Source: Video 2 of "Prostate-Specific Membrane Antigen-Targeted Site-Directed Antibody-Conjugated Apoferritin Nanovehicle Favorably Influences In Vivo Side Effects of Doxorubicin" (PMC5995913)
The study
The authors enclose the fluorescent anti-cancer drug doxorubicin (DOX) in horse spleen apoferritin (APODOX), with or without surface antibodies against prostate-specific membrane antigen (PSMA), and compare these carriers with free DOX in cultured cells and in tumour-bearing mice.

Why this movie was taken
It is one of a set of time lapses comparing the forms of DOX. Living human LNCaP prostate cancer cells in a flow chamber are treated with APODOX, the carrier without antibody. Single panel from a holographic (quantitative phase) microscope: grey level reports cell dry mass per area (pg/µm²), brighter meaning more mass; the red overlay is taken to be DOX fluorescence. The dose given for the uptake work is 34 µM DOX; it is not stated separately for this movie. The printed clock (hours:minutes) runs from 00:00 to about 24:00 over 361 frames, so about 4 min per frame. Scale bar 50 µm.

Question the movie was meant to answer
Does the DOX signal in the cells change during treatment with this carrier, and does the shape or state of the cells change, and when?

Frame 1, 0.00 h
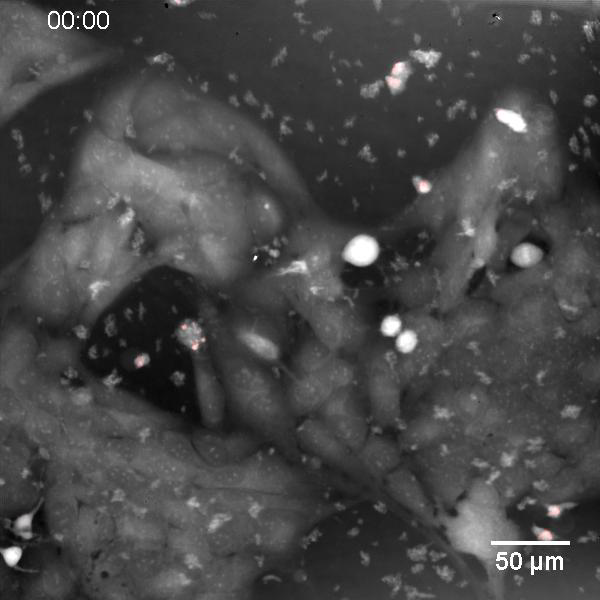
LNCaP cells are adherent, epithelial-like prostate cancer cells, and here they form a mostly continuous, living sheet with almost no detectable DOX inside it. Spread cells pack against one another around a few bare gaps, their dry mass distributed thinly over broad areas. A few have drawn their mass into dense, compact spheres. The adjoining pair of small spheres could be daughters of a recent division, and a rounded cell to their right carries a denser band like a metaphase plate. Other rounded cells may be in mitosis, loosely attached or dying, and one frame cannot decide.

The experiment asks whether the protein cage gets drug into these cells. From other work, human transferrin receptor 1 takes up H-chain ferritin, but the horse spleen cage is about nine-tenths L subunits, so entry may use another receptor, such as SCARA5, or fluid uptake [PMC5676598]. Cages that reach acidic endosomes and lysosomes could loosen there. Freed DOX then intercalates into DNA and poisons topoisomerase II, leading to damage, arrest and death over hours.

At 00:00 DOX signal is confined to a few small, dense bodies and granular clusters, several lying in cell-free space; these are probably dead cells or debris that bind drug readily. Irregular unlabelled clumps lie over both cells and bare substrate. Similar clumps appear in the antibody-carrier movies but not the free-DOX one, so they are probably deposited carrier rather than organelles. Faint signal in the sheet would not rule out uptake, because DNA binding and caging can both quench DOX fluorescence; nor can DOX show in the densest spheres, which already saturate the display.

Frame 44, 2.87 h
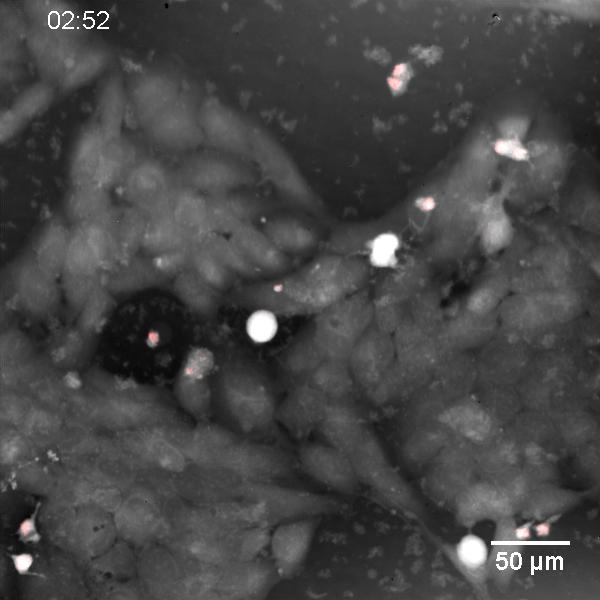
Most of the sheet still behaves like living, proliferating epithelium, with no clear DOX signal inside its spread cells after almost three hours. The adjoining pair of small spheres flattened by about 00:28 and merged into the sheet by 00:56, supporting the reading that they were fresh daughters. The cell with the metaphase-like band blebbed and shrank at 00:56, then flattened as one oval cell by about 02:00, so it left mitosis, though two daughters cannot be told apart. Neighbours also spread into the bare spaces, narrowing them, so adhesion and actin-driven motility are intact.

Two other cells drew in. The one near the lower edge, crossed by a dense band from about 00:36, rounded by about 01:30, probably entering mitosis. The cell beside the central gap condensed by 00:36, loosened and changed shape from about 01:30, then rounded abruptly between 02:20 and 02:36; mitotic entry and injury are both possible. The large sphere stayed round past 02:24, then became lobed by 02:52, which could be late division or blebbing.

DOX signal newly marks already compact bodies at the upper-right and lower-left edges, within about an hour. They are probably dying cells with leaky membranes. Deposits largely vanished from over cells but lingered, fainter, on bare substrate; cells may have engulfed some, though dissolution, wash-off or focus drift could contribute.

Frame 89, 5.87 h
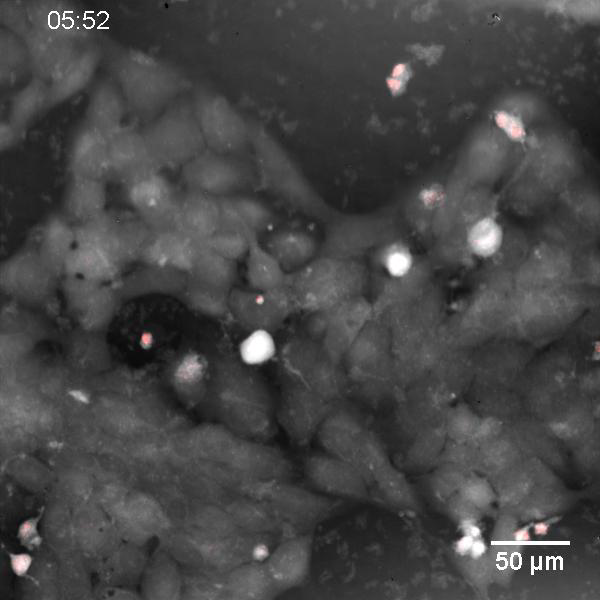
The sheet stays largely intact and its spread cells still show no clear DOX signal, but rounded cells are slow to return to it. The lobed sphere separated into two ragged masses by 03:00, which became two adjoining spheres by 03:40. This resembled division, yet one then slid against the other, and by about 04:30 only one rounded body was evident. It has since become smaller, with a dimmer margin beside it. One daughter overlying or flattening beneath the other, failed cytokinesis, or blebbing and death could each explain this.

The sphere at the lower edge held its shape for almost four hours, stretched at 05:40 and broke into blebbing lobes by 05:48. This repeats what the first sphere did, so a late, disorderly division is as likely as apoptosis. The sphere beside the central gap has stayed round for more than three hours, long for a normal mitosis. A cell to the right gradually drew its mass inward, rounding by 05:52.

DOX signal strengthens in compact bodies at the lower left and lower centre, consistent with drug binding in dying cells. Without an untreated control, drug toxicity remains a guess.

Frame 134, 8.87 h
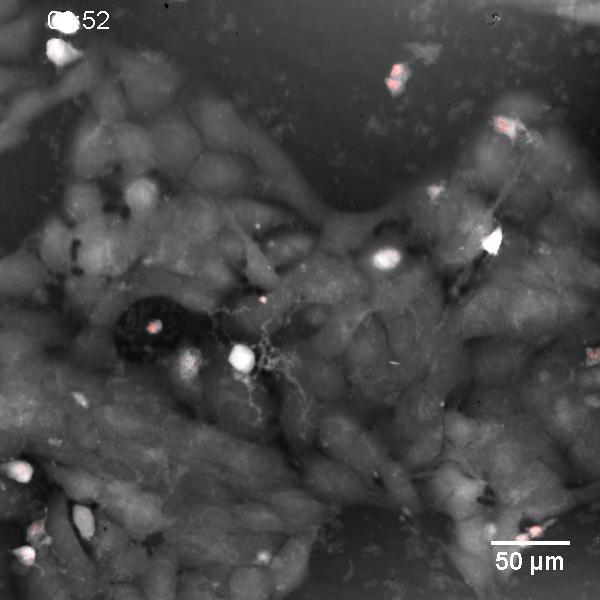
Single cells are now collapsing within the sheet, while another completes a late, ragged division. The lobes at the lower edge gathered into two dense spheres by 06:20. One flattened from about 06:52 and merged with the sheet, and the other thinned until barely distinct by 08:52. Respreading daughters explain this better than apoptosis, although a neighbour could have engulfed the second. That cell had stayed round for about four hours, so its mitosis was probably delayed.

The sphere beside the central gap drew out two arms by 06:24, perhaps slipping from mitosis and trying to respread, but by 06:52 had recoiled into a dense ball trailing knotted threads that later reached over its neighbours. These could be retraction fibres or the beaded protrusions some apoptotic cells make.

The rounded cell to the right shrank into an angular, dense body by 07:20, and others condensed at the upper-left edge. At the left edge a cell pulled away from its neighbours by 07:52, nearly unlabelled. Its DOX signal then rose steadily to 08:52 while its dry mass per area held steady, so it gained visible drug after collapse. A nearby cell shrank between 08:24 and 08:52, still without clear signal. This order suggests that drug binding becomes visible as membranes leak, though earlier quenched uptake could have caused the collapse.

DOX signal faded from the lower-centre body, so labelling is not always lasting. Most spread cells remain attached and unlabelled.

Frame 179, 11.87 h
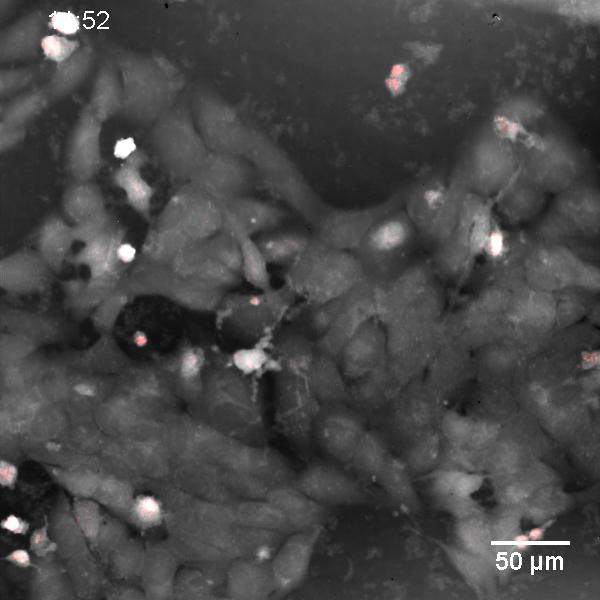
Collapse is reaching more of the sheet, yet one long-rounded cell returns to it. The oval body left from the first dividing sphere began to spread at about 11:00 and had become a thick, attached cell by 12:00. Its earlier failure to flatten was therefore delay rather than death.

In the lower left, one end of a spread cell bulged at 11:20, ringed by small granules that are probably blebs or torn adhesions. By 11:52 it was a dense, DOX-positive ball, so collapse and first labelling fell within about half an hour. Rounding may simply have concentrated drug already inside. Nearby, an isolated oval cell thinned between about 09:30 and 10:16, before any clear rise in DOX signal, so it may have leaked or partly respread.

In the upper left, a cell retracted from its neighbours by 09:52, then shrank and became faintly DOX-positive. Two very dense bodies appeared beside it, by 10:52 and 11:36. Their cores saturate the display and cannot reveal DOX, but their thinner rims carry little or none. The thread-bearing central cell became ragged by 09:56, fragmented by 10:16, then partly recompacted, resembling slow apoptosis. Most spread cells stay attached and unlabelled.

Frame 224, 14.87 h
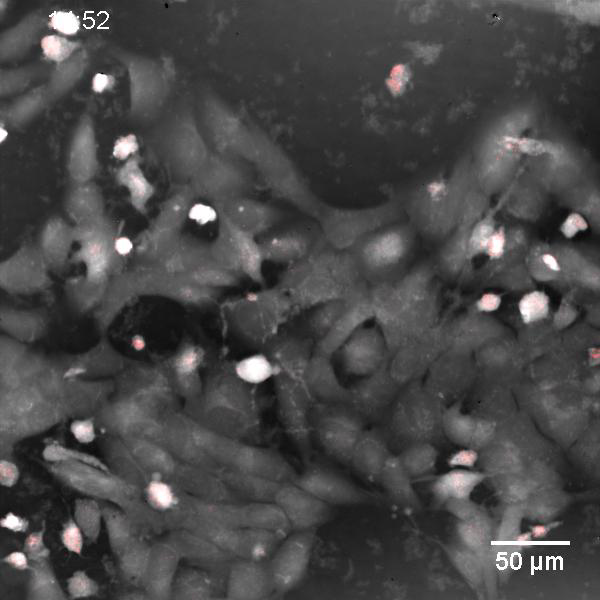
Cell death now accelerates and becomes scattered across the sheet, with most new collapses after about 13:20. At the right, one cell shrank at 13:20 and three neighbours were compact by 13:52; others condensed in the upper left by 13:52 and 14:24, leaving bare patches. Neighbours have not closed these patches, unlike the early gaps.

In cells whose DOX can be read, signal again usually follows shape change. A lower-left cell drew into a spindle by 12:52 with little signal, then became clearly DOX-positive over the next one to two hours. The ball that formed beside it kept gaining signal until after 14:00, although its dry mass per area hardly changed. The very dense upper-left body turned ragged by about 13:52, and even its thin rim went from unlabelled to DOX-positive. This fits apoptosis followed by membrane leakage. The newest upper-left bodies saturate the display, so their apparent lack of DOX is uninformative. Faint specks in a few attached cells, slightly above bare substrate, hint at uptake.

The thread-bearing cell became a smooth, dense oval by 13:52, its beaded threads left on neighbours. The long delay suits accumulating DNA damage, possibly through p53, functional in LNCaP from other work; without a control, this remains a guess.

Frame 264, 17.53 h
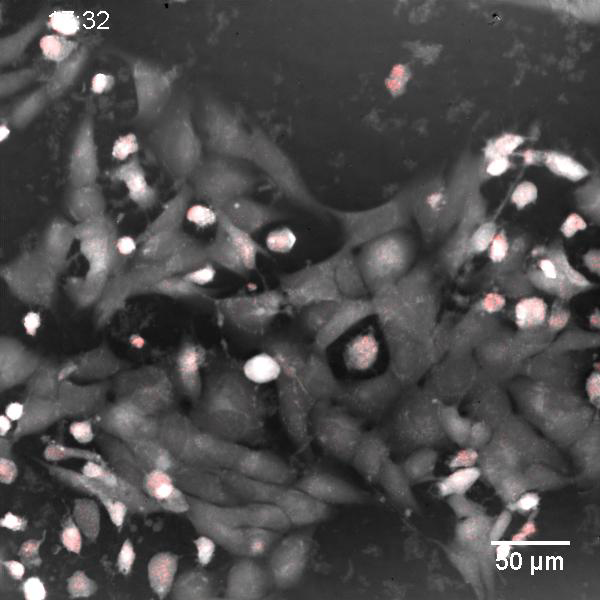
Death is now moving through neighbouring groups of cells, each collapsing within about half an hour. In the upper-right group, one cell drew in its mass by 15:44, a second balled up by 16:12 and a third became a dense spindle by 17:04. Detachment may pass strain to neighbours, or these cells may simply share the same drug exposure. Another cell left of the centre condensed after 17:04.

The cell enclosed by the central sheet loosened at its edges from about 14:00, then recoiled between 15:44 and 16:04, leaving a bare moat. It never became very dense, so its DOX can be followed: signal was barely present before recoil, then rose about threefold between 16:04 and 17:16 while its dry mass per area stayed almost constant. Packing alone cannot explain that; drug entered, or became fluorescent, after collapse. Its neighbours stayed attached but had not closed the moat by 17:32.

Attached cells are also gaining DOX. An elongated cell in the upper left brightened steadily from about 15:00, well above bare substrate, and the thick cell above the moat, survivor of the early division, carries faint specks. Uptake therefore becomes visible in some cells before they collapse, though their thickness helps. At the right, an older compact body lost dry mass as its DOX signal strengthened, fitting leakage and drug binding to exposed DNA. The smooth central oval is too dense to read except at its faintly labelled rim.

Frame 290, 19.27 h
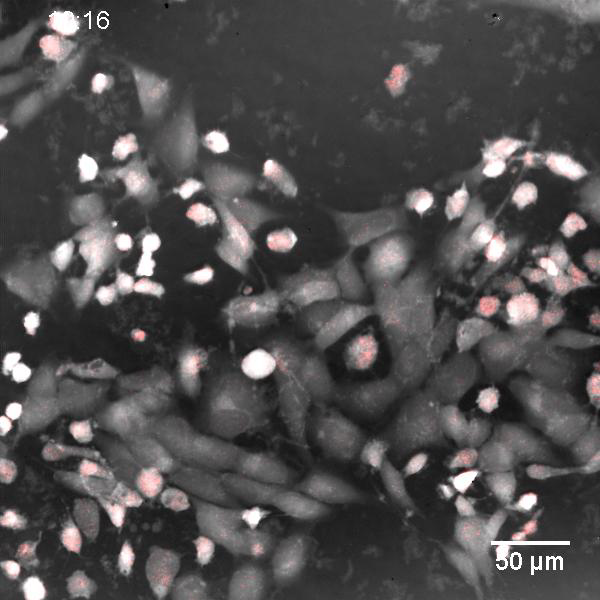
Death now takes out whole stretches of the sheet. Two cells on the upper-left margin condensed between 17:32 and 17:48, and a long neighbour followed by 18:24. The band of cells beside them began retracting at 18:40 and was a cluster of dense bodies by 19:00, joining separate gaps into one bare area. Two cells near the upper-right group also balled up by 19:00, and single cells collapsed in the lower sheet by 19:16.

Mass is packed inward, with no sign of immediate rupture, which favours apoptosis. In other cells, caspase cleavage of ROCK1 drives forceful actomyosin contraction [PMC8087448]; that probably acts here too. Neighbours collapsing in turn fits lost mutual anchorage or a shared dose.

Most new upper-left bodies are so dense that they saturate the display; only their rims can be read, and these carry weak DOX signal. Meanwhile spread cells are gaining signal slowly: the elongated upper-left cell, still attached, is now several times brighter in DOX than at 15:00, and cells around the moat lie faintly but consistently above bare substrate. Visible uptake thus precedes collapse in some cells, while the strongest signal still belongs to those already shrunken. The thick cell above the moat keeps its specks yet remains attached, so a faint signal does not predict prompt death. The moat widened slightly to about 18:50 and remains unclosed.

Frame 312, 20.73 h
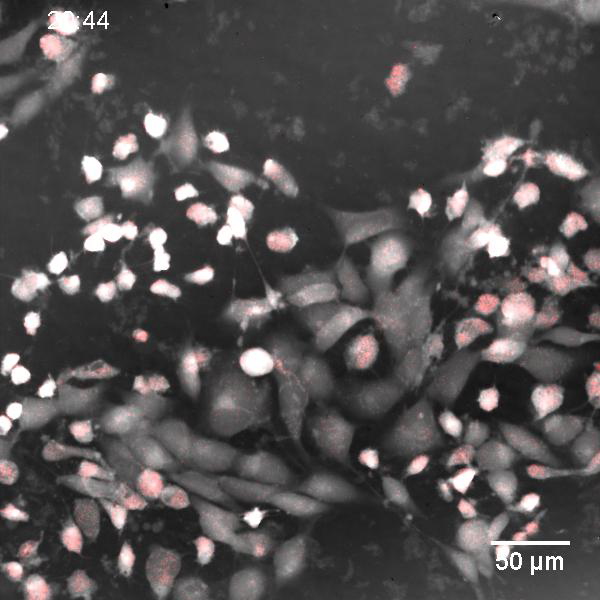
Apoptosis-like collapse goes on clearing the upper-left sheet. A marginal cell balled up by 19:32, and neighbours below it condensed into a dense cluster by 19:44. In the elongated group nearer the centre, one part compacted by 20:00 and the rest by 20:16, pulling out a taut thread to a cell still attached below. One of these cells had carried slowly rising DOX signal for hours while attached, so for it visible uptake came before collapse. The thread suggests that adhesions outlast contraction, so collapsing cells could tug on their neighbours, though shared drug exposure remains equally plausible.

At the right, several cells also drew inward by 20:44, widening bare ground. Some right-hand bodies and a freshly shrunken cell in the lower-left sheet carry DOX signal. Most new upper-left bodies saturate the display, so little can be said of their drug. An older dense body at the lower-left edge became DOX-positive, fitting delayed membrane leakage.

The moat has narrowed by only about a tenth since its widest, a small inward creep of its neighbours, so repair is weak rather than resumed. The cell inside it keeps its strong DOX signal. The thick cell above remains attached and its own signal is rising slowly.

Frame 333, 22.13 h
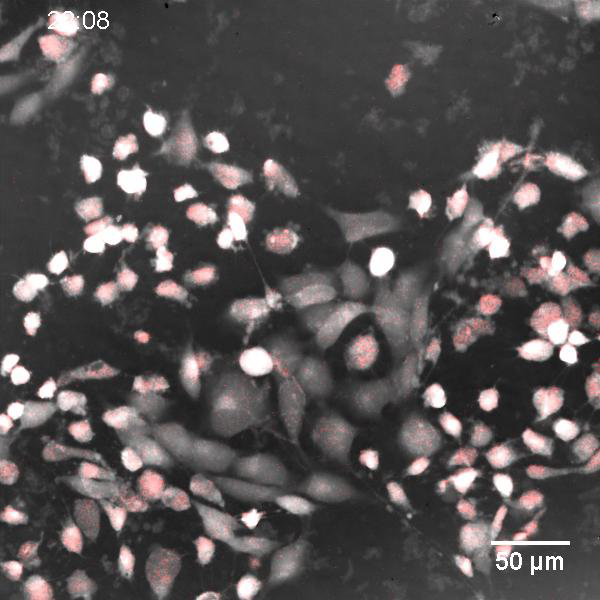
Apoptosis-like collapse now clears the right side of the sheet, and earlier casualties in the upper left begin to leak. Right-hand cells drew inward from about 21:12 and within half an hour formed a tight cluster of dense bodies around an older DOX-positive one. A cell bordering the same gap shrank gradually, then balled up between 21:28 and 21:40. Cells below condensed one by one until 22:08, so death is locally clustered but not simultaneous.

The thick cell above the moat, the respread product of the early division, became a smooth, dense ball between 21:12 and 21:28. Its DOX signal had climbed slowly for several hours while it was attached, about doubling from 19:12 to 21:00, so drug became visible before collapse here. Afterwards the ball saturates the display, and its white core cannot show whether drug was concentrated or lost.

Several upper-left bodies that were dense at 19:00 now look less dense, and DOX signal has grown even at their readable rims. This fits secondary necrosis: membranes probably fail after collapse, letting drug reach DNA, although falling density also unmasks signal already in the cores. The central sheet persists, faintly DOX-positive above bare substrate, but the moat has stopped narrowing.

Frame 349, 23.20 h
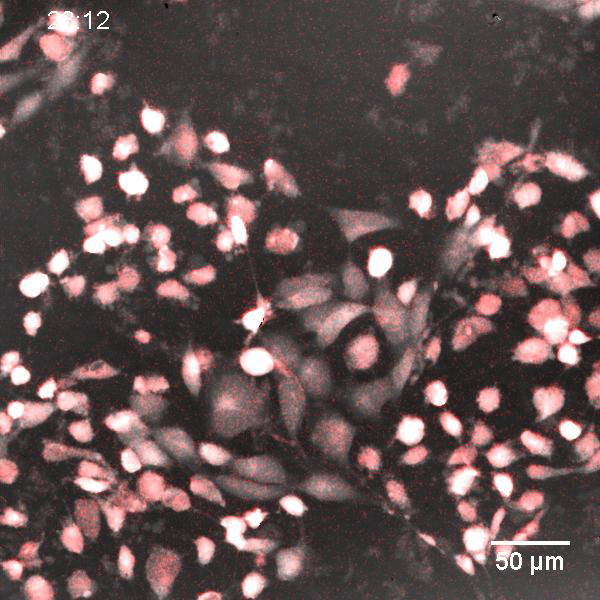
Apoptosis-like collapse is now eating into the edges of the surviving central sheet. A cell at its lower right rounded slowly, then became a smooth, dense ball between 22:28 and 22:40. The cell tethered by the taut thread also drew in its mass, becoming compact by 22:52. It collapsed over two hours after its partner while the thread persisted, so tugging alone is unlikely to be the immediate trigger. An elongated cell in the lower sheet condensed by about 22:28, and part of the long band above it by 23:12.

Older casualties continue toward secondary necrosis: the small body below the central sheet lost density as its DOX signal strengthened by 22:52, probably as its membrane leaked.

The later DOX rise, between 23:00 and 23:12, also covers bare substrate, so it probably reflects a detection or display change and cannot establish sudden uptake by attached cells. The inner sheet remains spread, and the moat stays open.

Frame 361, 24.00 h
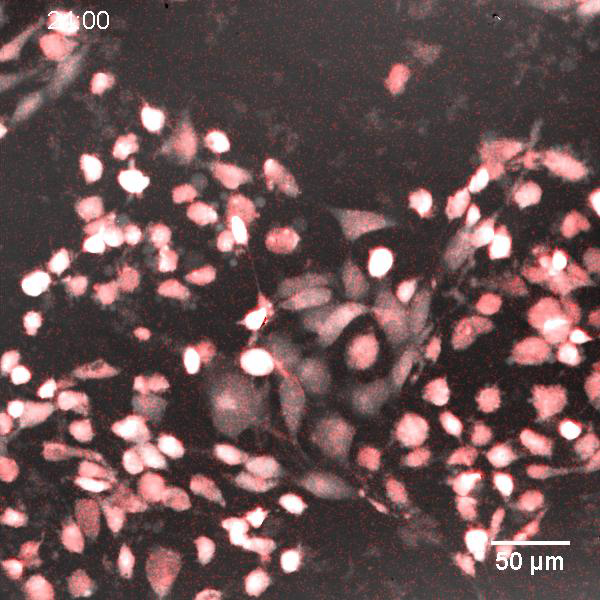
Apoptosis-like collapse takes the rest of the lower band, while neighbouring casualties progress to membrane failure. Two long, paired cells there drew in their ends gradually from about 23:20 and were a short, dense pair by 24:00. A cell to their left condensed mainly after 23:36, and the spindle beside the sheet lost its tapering tail and rounded by 23:52. Shortening over tens of minutes, with mass drawn inward, fits actomyosin contraction as adhesions release.

At the right, several compact bodies became broader, less dense and more ragged, with clearer DOX signal, as expected of secondary necrosis. Faint round blisters beside some upper-left bodies are probably swollen membrane.

The inner sheet stays attached, and its DOX signal is about twice that of the still-raised background, continuing a slow gain that began before the general rise; it probably holds some drug. Over 24 hours, strong DOX signal has mostly followed collapse in cells that can be read, while weak signal built up in attached ones beforehand. The densest bodies, which saturate the display, cannot be placed in that order. Quenched or caged drug may have acted earlier, but without an untreated control the carrier's role stays inferred.

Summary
LNCaP cells begin as a living, adhesive sheet with dry mass spread thinly. Until about 03:00 they still respread after apparent division and narrow bare gaps. Some rounded cells then return only after hours, and by 08:52 single cells within the sheet are collapsing. Collapse accelerates after about 13:20: dense bodies number about 24 at 13:00, 60 at 18:00 and over 110 at 23:00, while spread cells shrink from about 64% of the field at 06:00 to 34%. Much of the upper left clears between 17:32 and 20:44, then the right and lower sheet by 24:00. A central island remains attached.

Individual cells usually draw their mass inward within about half an hour. In several that stay readable, DOX signal rises strongly after collapse while density holds steady; hours later many lose density and become ragged. Weaker signal builds up in some attached cells beforehand. This fits slow uptake and apoptosis with actomyosin contraction, then secondary necrosis, in which leaking membranes expose DNA to drug. From other work, DOX poisons topoisomerase II, and horse spleen ferritin, rich in L subunits, may enter by routes other than transferrin receptor 1 [PMC5676598]. Neither carrier entry nor DNA damage is visible here.

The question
Yes for both changes, but not for their cause. The sheet is spread at 00:00, locally failing by 08:52, widely interrupted at 17:32 and mostly compact bodies by 24:00. DOX signal increases first in already compact bodies within about an hour, then in dying cells from 07:52, and from about 15:00 faintly but steadily in attached cells, above bare substrate. The general rise from 23:04 covers bare substrate too; a similar rise reverses in a companion movie, so it is probably a detection change. The densest bodies saturate the dry-mass display, so their lack of DOX signal means nothing. In the free-DOX movie nearly all cells are compact by 05:56, much earlier than here, as slow release would predict, but that is one sparser field. Without untreated or empty-carrier cells, this movie cannot assign death to APODOX or show how DOX entered.

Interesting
First, rounded cells meet different fates. The lower-edge sphere stayed round about four hours, split and respread. The large sphere split by 03:00, and its visible product respread only around 12:00, slowly gained DOX, then collapsed by 21:28. The central thread-bearing cell rounded by 02:36 and stays a dense oval whose rim gains DOX. Delayed mitosis is likely, its cause a guess; a chromatin reporter, phospho-histone H3 and annexin V would separate arrest from death.

Second, collapse clusters among neighbours and spares an inner island. Lost anchorage, shared exposure or differing cell-cycle state could explain this. I am fairly sure of the clustering, unsure of the cause. Spatial statistics against untreated sheets, cell-cycle reporters and laser ablation of single cells would test it.

Third, the moat around the recoiled cell, open by 16:04, widens until about 18:50, then narrows by only about a tenth and never closes. Other epithelia often extrude dying cells and seal the gap, so drug may weaken this repair. The failure is clear, drug involvement uncertain; actin and E-cadherin imaging after ablation, with and without APODOX, would help.

